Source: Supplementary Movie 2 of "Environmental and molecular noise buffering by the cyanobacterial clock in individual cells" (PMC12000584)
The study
The authors grow the cyanobacterium Synechococcus elongatus PCC 7942 in a microfluidic 'mother machine' adapted for it, and follow a clock reporter in individual cell lineages under constant, cycling or noisy light, in wild type and clock mutants.

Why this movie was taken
It shows wild-type cells under the simplest cycling light, 12 h light (24 µmol m−2 s−1) and 12 h dark with abrupt switches, after 12 h of darkness in the chip. Green is eYFP with a degradation tag (half-life about 4 h), made from the clock promoter pkaiBC; it reports expression from that promoter. The label in the frames reads pkaiBC:eYFP:pLVA; the text calls it pkaiBC:eYFP-fsLVA. Grey is phase contrast. Single view of a row of narrow growth channels; loading does not fill every channel. Images every 60 min in the day and every 240 min at night, so frames are not evenly spaced in time; the printed clock runs from 0 to 107 h. No scale bar stated.

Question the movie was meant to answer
How does the reporter signal in individual cells and lineages behave over several days of regular light/dark cycles, and how do lineages compare with each other?

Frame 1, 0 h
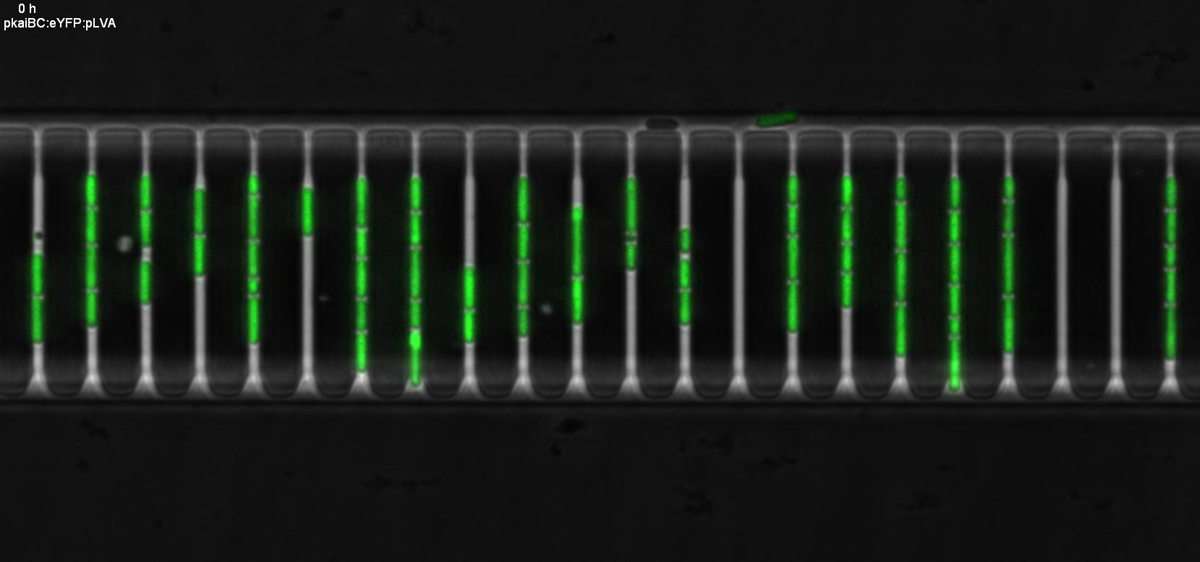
Each channel holds a short file of rod-shaped *Synechococcus elongatus*, photosynthetic cells that each carry their own circadian clock. KaiA, KaiB and KaiC drive a roughly 24 h cycle of KaiC phosphorylation, and SasA and CikA relay its phase to the regulator RpaA, which times transcription. In other work on this species, kaiBC expression peaks around subjective dusk. Here eYFP reports that promoter, and the tag's roughly 4 h half-life lets the signal fall as well as rise. Light also powers growth, so descendants should push toward the flared channel mouth while the cell at the narrow end founds a lineage that can be followed. The experiment asks whether regular light and dark hold these separate clocks in step.

The cells have just spent 12 h in darkness, yet nearly all contain clear eYFP, with up to about twofold differences between files. Much of this is probably protein made earlier: darkness represses transcription genome-wide in this species, kaiBC included (PMC4494158), and degradation may slow when energy is low. One frame cannot separate retention from new synthesis, or give clock phase. Files of one to about five cells, some not seated at the narrow end and a few channels empty, reflect loading; growth has yet to fill them.

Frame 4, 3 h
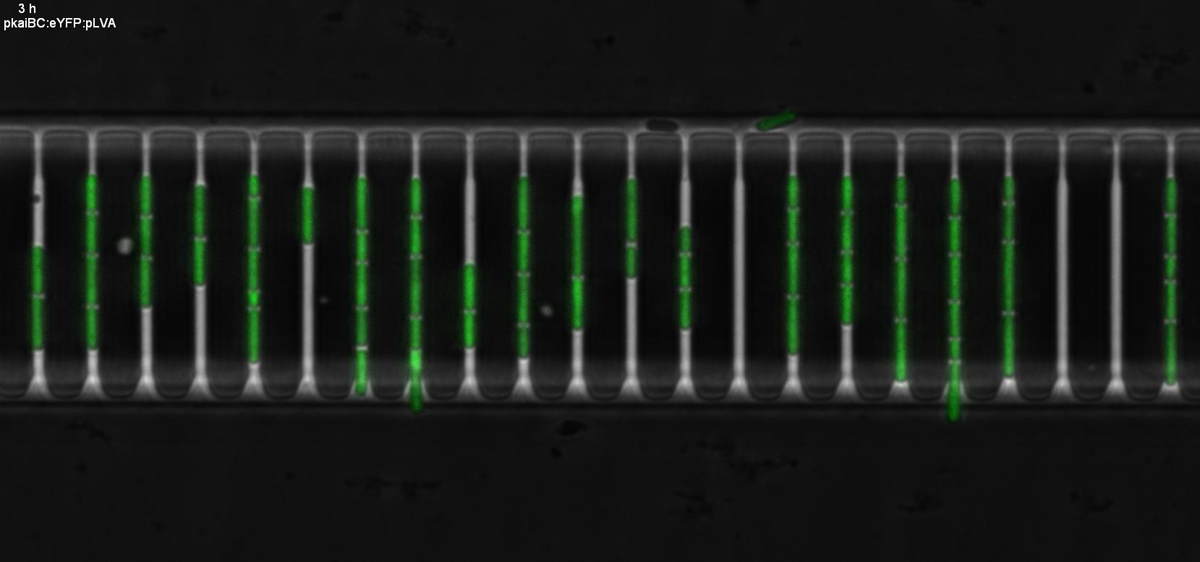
The cells have entered day and resumed growth while kaiBC promoter output stays too low to replace the eYFP they carried in. The reporter dims in essentially every cell, modestly in the first hour and more clearly over the next two. Files lengthen only about 10–15% in 3 h, so dilution explains a small part of the loss. Degradation through the tag probably does most of it; with a half-life near 4 h, about 40% would disappear even without growth. Photobleaching could add to it. The fall supports, without proving, the earlier idea that much of the starting signal was protein retained through darkness.

Elongation also looks slow at first, then quickens, as expected if photosynthesis is restoring energy. Growing files push their outermost cells into, and in two channels beyond, the flared mouth. Lineages decline together although neighbours cannot share clock proteins, so the common light history probably aligns them; modest brightness differences persist.

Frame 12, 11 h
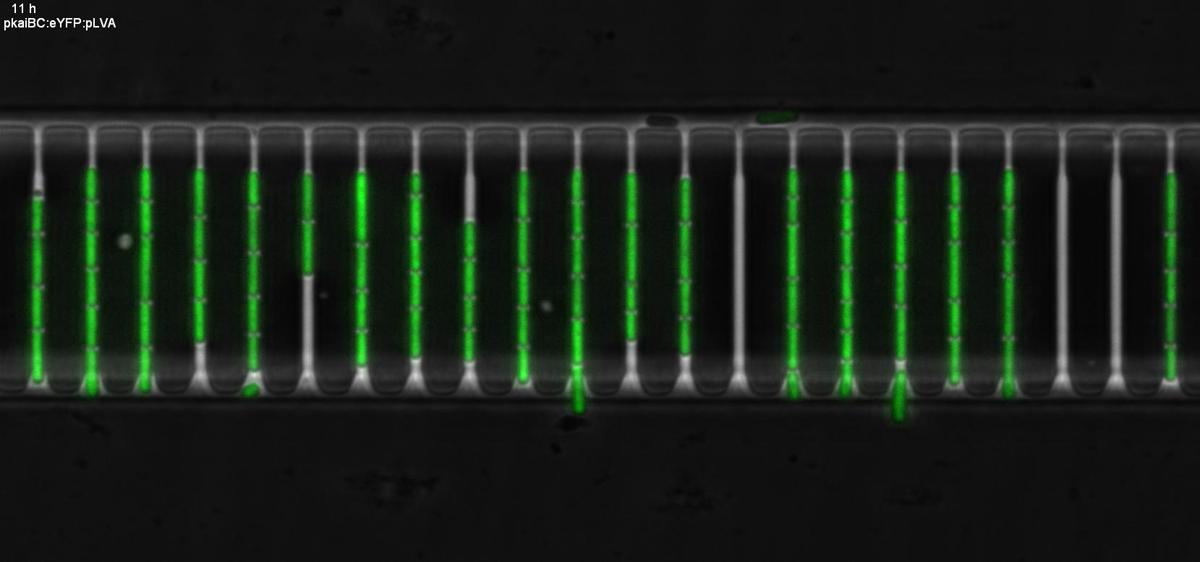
The clock has probably turned the kaiBC promoter up through the second half of the day, so synthesis now outruns loss. The eYFP keeps falling to a low at about 6 h, begins to recover by 7–8 h and climbs steeply by 10–11 h, before lights-off. At the low point production matches degradation plus dilution, so promoter output probably began rising earlier. Files lengthen about 70–80% over these 8 h, making the rise a real gain in synthesis. A loose, apparently non-growing cell outside the channels only fades, arguing against a simple imaging change.

The turnaround comes hours after dawn in unchanged light, fitting KaiC phosphorylation acting through SasA and RpaA to raise dusk genes, although a slow recovery from darkness could contribute. Unconnected lineages reach their lows within about an hour and a half of each other, but amplitude differs: one founder cell brightens early and strongly, while its neighbouring lineage, whose single cell had divided by 6 h, remains dimmer.

Divisions cluster around the low: in most files the innermost cell gains its first new division site at 6–9 h, once growth has reached its fastest rate, about 8% per hour.

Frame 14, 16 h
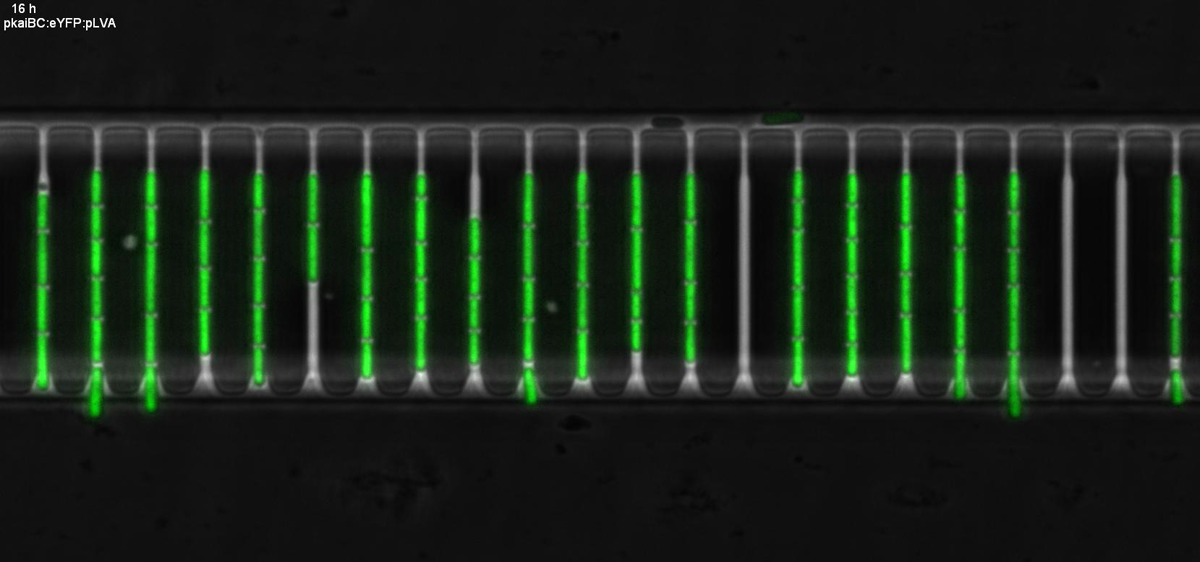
Lights-off, due at about 12 h, halts growth, while eYFP reaches a higher level than it had at dusk. Files lengthen by roughly 5–7% in the last hour of day, pushing outer cells into the supply channel, where flow probably carries some away. From 12 to 16 h, file lengths and division sites do not change, as expected once photosynthesis stops supplying energy for growth.

Every lineage is brighter at 16 h than at 12 h, by about 8–18%, including cells that had lagged at 11 h. The loose cell outside the channels does not brighten. Slower degradation and an end to dilution can hold eYFP but cannot raise it, so new fluorescence must have appeared after 12 h. Likely sources are chromophore maturation of protein already made and translation of transcripts left at dusk. Continued kaiBC transcription is less likely, because darkness represses this gene within about 30 min and speeds mRNA breakdown in this species (PMC4494158). With one night frame so far, the peak time is unknown. The rise is nearly proportional across lineages, so their amplitude differences persist; only a small part of the signal is clipped by the display, which slightly underestimates the gain.

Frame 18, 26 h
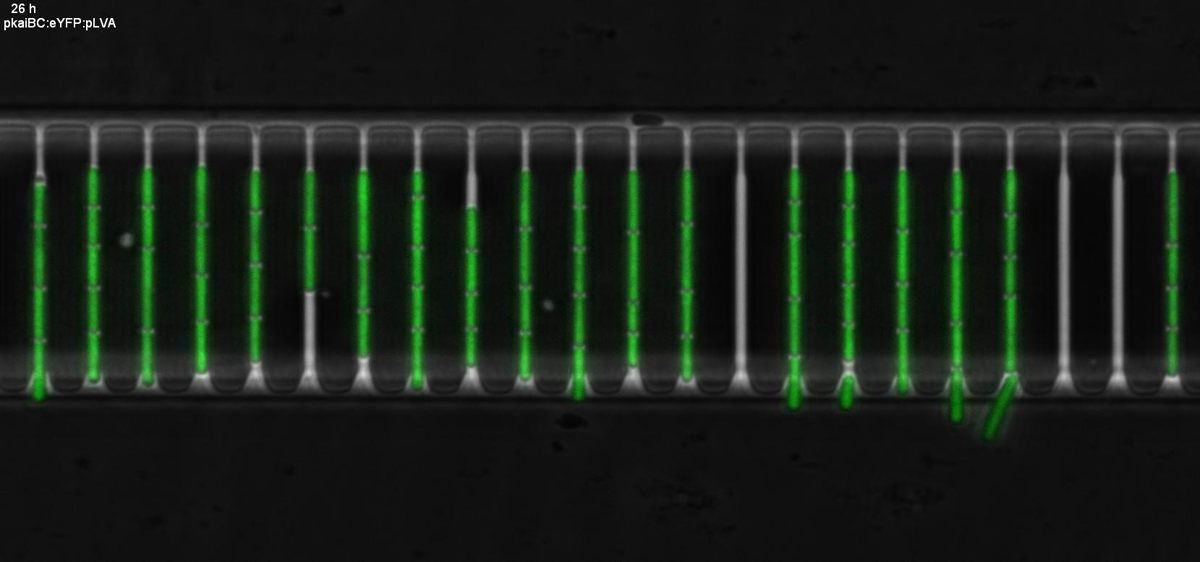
The cells hold their eYFP through the dark, then clear it once light and growth return. From 16 to 24 h file lengths stay fixed and the reporter falls only about 8%, whereas a 4 h half-life without synthesis would leave about a quarter. Degradation has therefore probably slowed with low energy, although residual synthesis could hide some loss. This supports the idea that the signal at 0 h was carried over from the night before.

After lights-on, due at 24 h, files lengthen about 5–6% per hour, expelling several outer cells, and every lineage dims by about a quarter by 26 h. The loss exceeds this dilution, so proteolysis has probably resumed while the kaiBC promoter is low; more frequent imaging could add bleaching.

Lineages fall in step, as on the first morning, but amplitude differences survive: one founder's lineage stays brighter than the adjacent two-cell lineage by about the same ratio as at 16 h.

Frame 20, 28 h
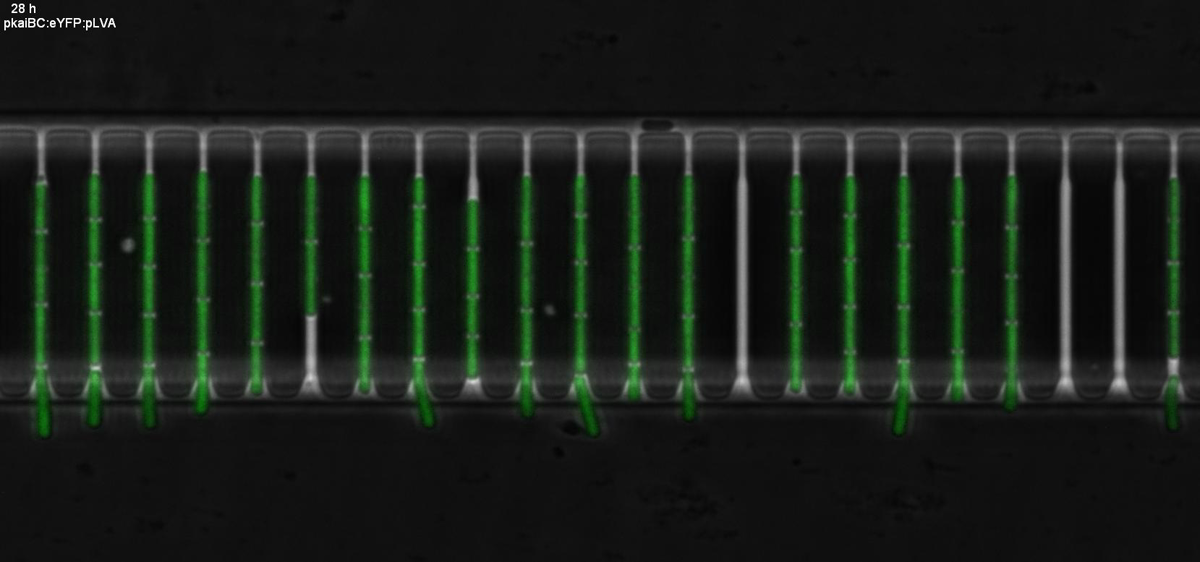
The cells continue the morning decline, 2–4 h after lights-on: they lose eYFP faster than the kaiBC promoter replaces it. Every lineage dims at 27 h and again at 28 h, with no lineage yet turning upward. Files lengthen about 7% per hour, roughly 15% over the interval, so growth alone would dilute the reporter by only about 13%. The actual loss is about a third, and proteolysis through the tag probably accounts for most of the rest, with some bleaching possible.

Growth is about a third faster than at the same hours of day one. The cells have probably recovered from loading and settled into the chip. This pushes outer cells into the supply channel, where several disappear by 27 h and new ones emerge by 28 h.

The founder lineage that was brighter than the adjacent two-cell lineage remains slightly so: lineages share timing while keeping different amplitudes.

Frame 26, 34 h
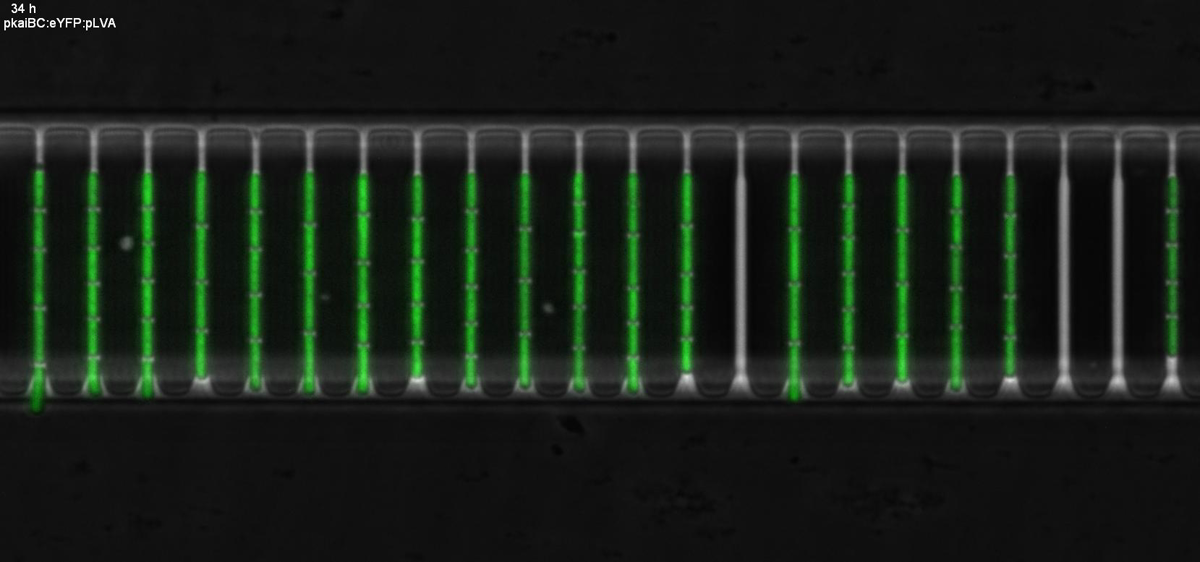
The kaiBC promoter has probably begun its daily rise again, reversing the morning loss of eYFP in every lineage. The reporter keeps falling to a low at about 30–31 h, turns up by 32 h and climbs steeply through 34 h. That places the low about 6 h after dawn, as on day one, although growth over the first 4 h of light was about one and a half times as great this time. This weakens slow recovery from darkness as the timer and favours the Kai clock, but identical nights precede both dawns, so light-driven timing is not excluded.

One file with room to extend lengthens about 40% from 28 to 32 h, roughly 9% per hour, as its two cells become four. Dilution plus a 4 h half-life would remove nearly a quarter of the eYFP each hour, so the rise needs strong synthesis. Divisions again cluster around the low: 17 of 19 founders gain a division site between 28 and 33 h, after which growth slows to 6–7% per hour in unchanged light.

Lineages reach their lows within about an hour and a half of each other, but amplitudes differ: the previously bright founder's lineage still outshines this neighbouring file.

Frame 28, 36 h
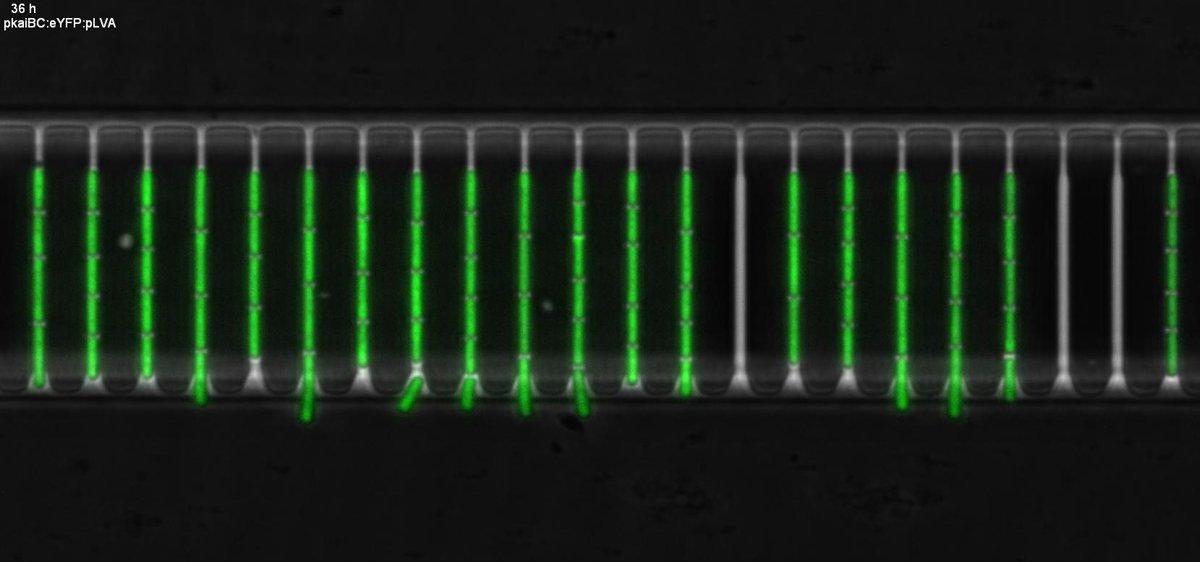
The cells reach their second dusk with the kaiBC promoter still strongly active and growth slowed by about a quarter from its midday rate. eYFP rises in every lineage at 35 h and again by 36 h, when lights-off is due, by about 15% each hour. Files with traceable division sites lengthen about 6–7% per hour, roughly 14% in all, so the gain must come from synthesis outrunning dilution and proteolysis. The light is unchanged, so the slower growth is not a light effect; the clock is one candidate, since elongation rate oscillates with a circadian period in constant light (PMC6275512). Energy is evidently sufficient for RpaA to drive dusk genes.

Growth keeps pushing outer cells into the supply channel; one that protrudes at 35 h is gone at 36 h, probably carried off by flow.

Lineages climb together but not to equal brightness: the file at the far end of the row stays dimmest, at about 70% of a typical file. The nearest occupied files are also somewhat dim, so uneven illumination toward the edge of the view could contribute. In one file a bright spot stands out at a cell pole beside a division site. It may be aggregated eYFP, in which case it would not report promoter activity.

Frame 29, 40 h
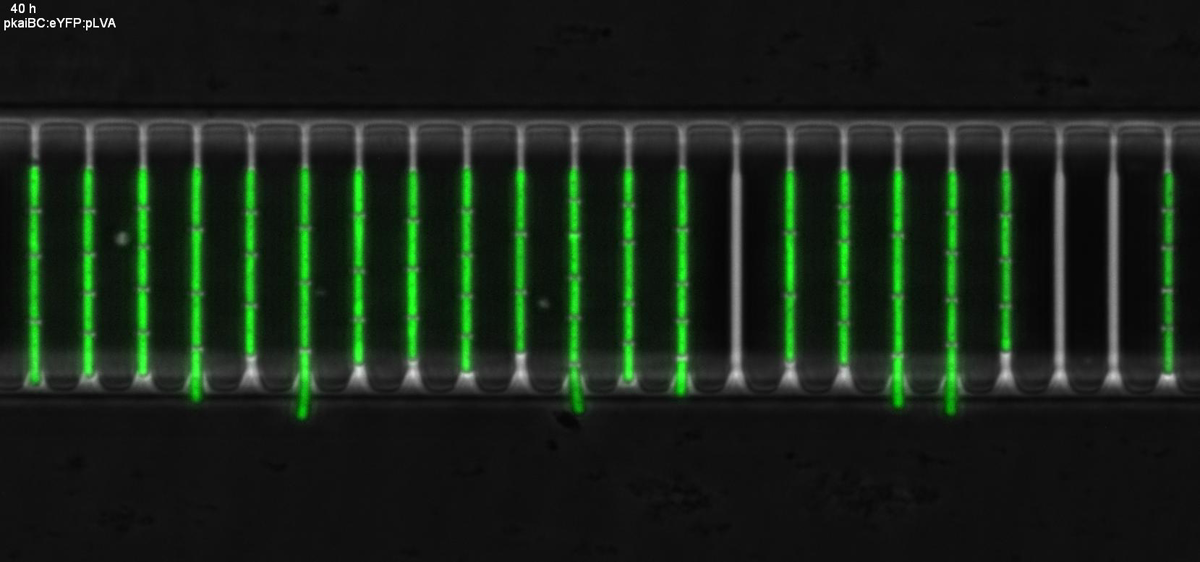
The second night stops growth again while the cells keep their eYFP and gain a little more. Over the 4 h after lights-off, due at 36 h, division sites stay in place to within the view's small drift, whereas the preceding day's rate would have lengthened files by about 30%. Every lineage is brighter at 40 h, by about 10–20%, the dim far-end file included. As on the first night, late translation or chromophore maturation after dusk could explain this gain, while slow degradation preserves what is already there; clipping of the brightest cells means the gain is slightly underestimated.

Four outermost cells disappear, each file now ending at its former last division site. Since the files did not lengthen, flow probably detached cells that daytime growth had already pushed into the mouths.

Founders stay in place and amplitude differences persist, including the dim far-end file. The polar bright spot also remains, consistent with a stable aggregate.

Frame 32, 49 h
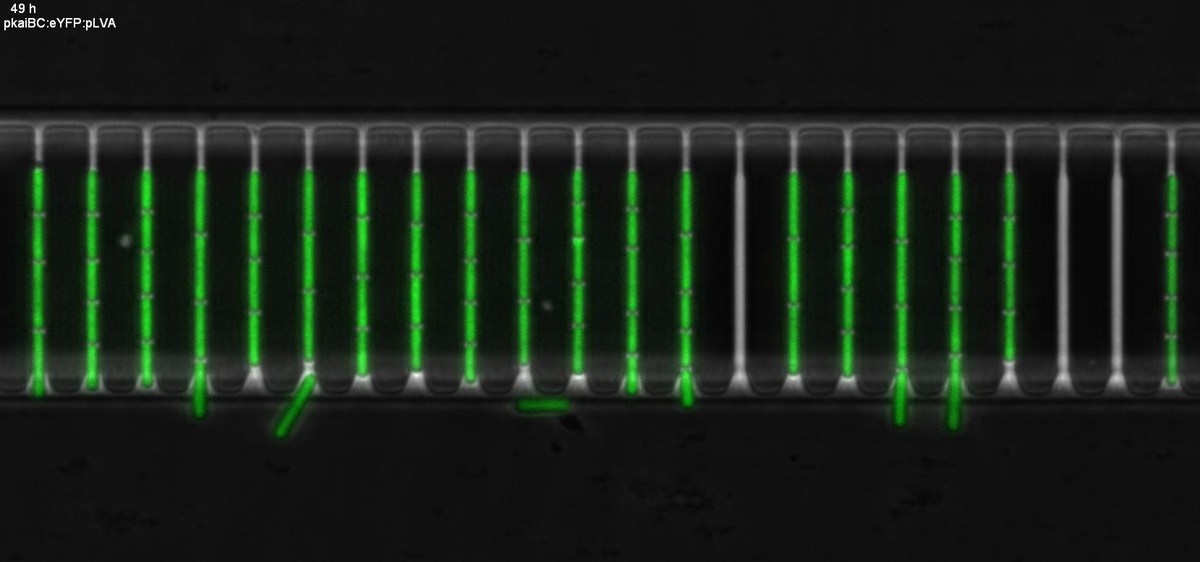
The cells hold their eYFP through the rest of the second night, then begin losing it within an hour of light. From 40 to 48 h division sites stay put and the reporter slips only slightly, again far less than a 4 h half-life would predict without synthesis. After lights-on, due at 48 h, every lineage dims visibly by 49 h while files lengthen only about 5%. Dilution is therefore a small part of this drop. Proteolysis, which is energy-dependent for such tags in other bacteria, has probably resumed while kaiBC promoter output is low.

The polar bright spot stands out more as its surroundings fade, strengthening the case for a degradation-resistant aggregate.

Outer cells that stayed attached all night come loose from two files by 49 h, one tilting at its mouth and another lying in the supply channel. Renewed growth probably pushed them off. Lineages start this third decline together, and the far-end file remains dimmer.

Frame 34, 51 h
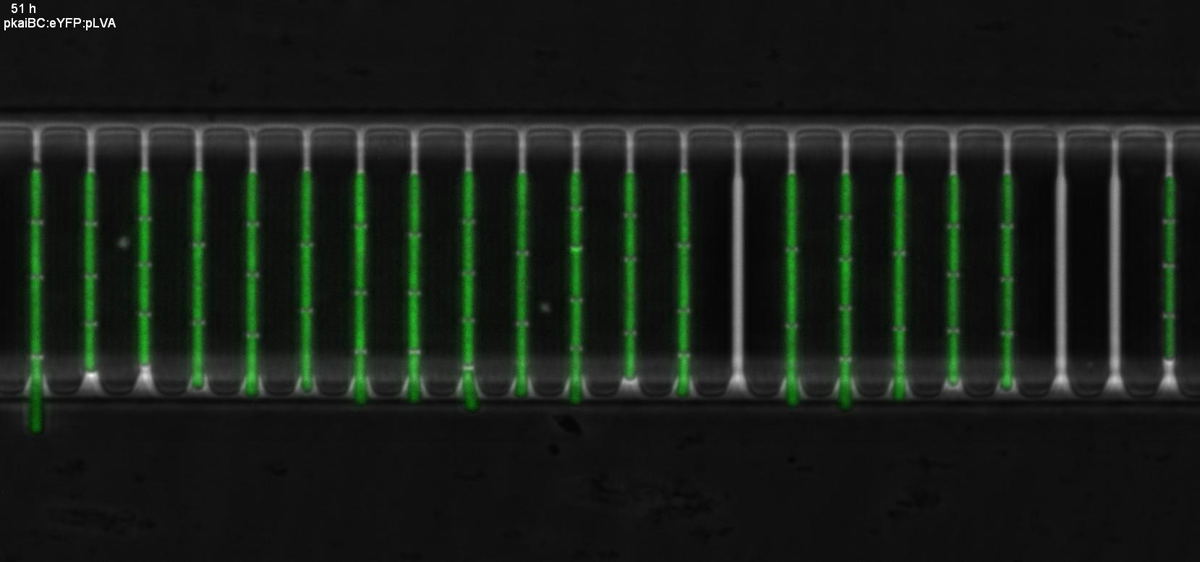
The cells continue their third morning in the same state as on earlier days: they clear eYFP faster than the kaiBC promoter replaces it while growth speeds up. Every lineage dims strongly by 50 h and less by 51 h, with none turning upward. Files with traceable division sites lengthen about 6% in the first hour and 7–8% in the second, so dilution alone would remove only about 13%. Proteolysis through the tag probably explains most of the remaining loss, with some bleaching possible. The smaller second step may mean that synthesis is starting to offset removal, but the display is too uncertain to decide.

The polar bright spot persists and moves outward with its division site as the cells above it elongate, as expected of a stable body anchored or trapped at that pole.

Growth and flow shed outer cells from several files, one tilting at 50 h before vanishing. Founders stay seated and lineages decline together, with the far-end file still dimmest.

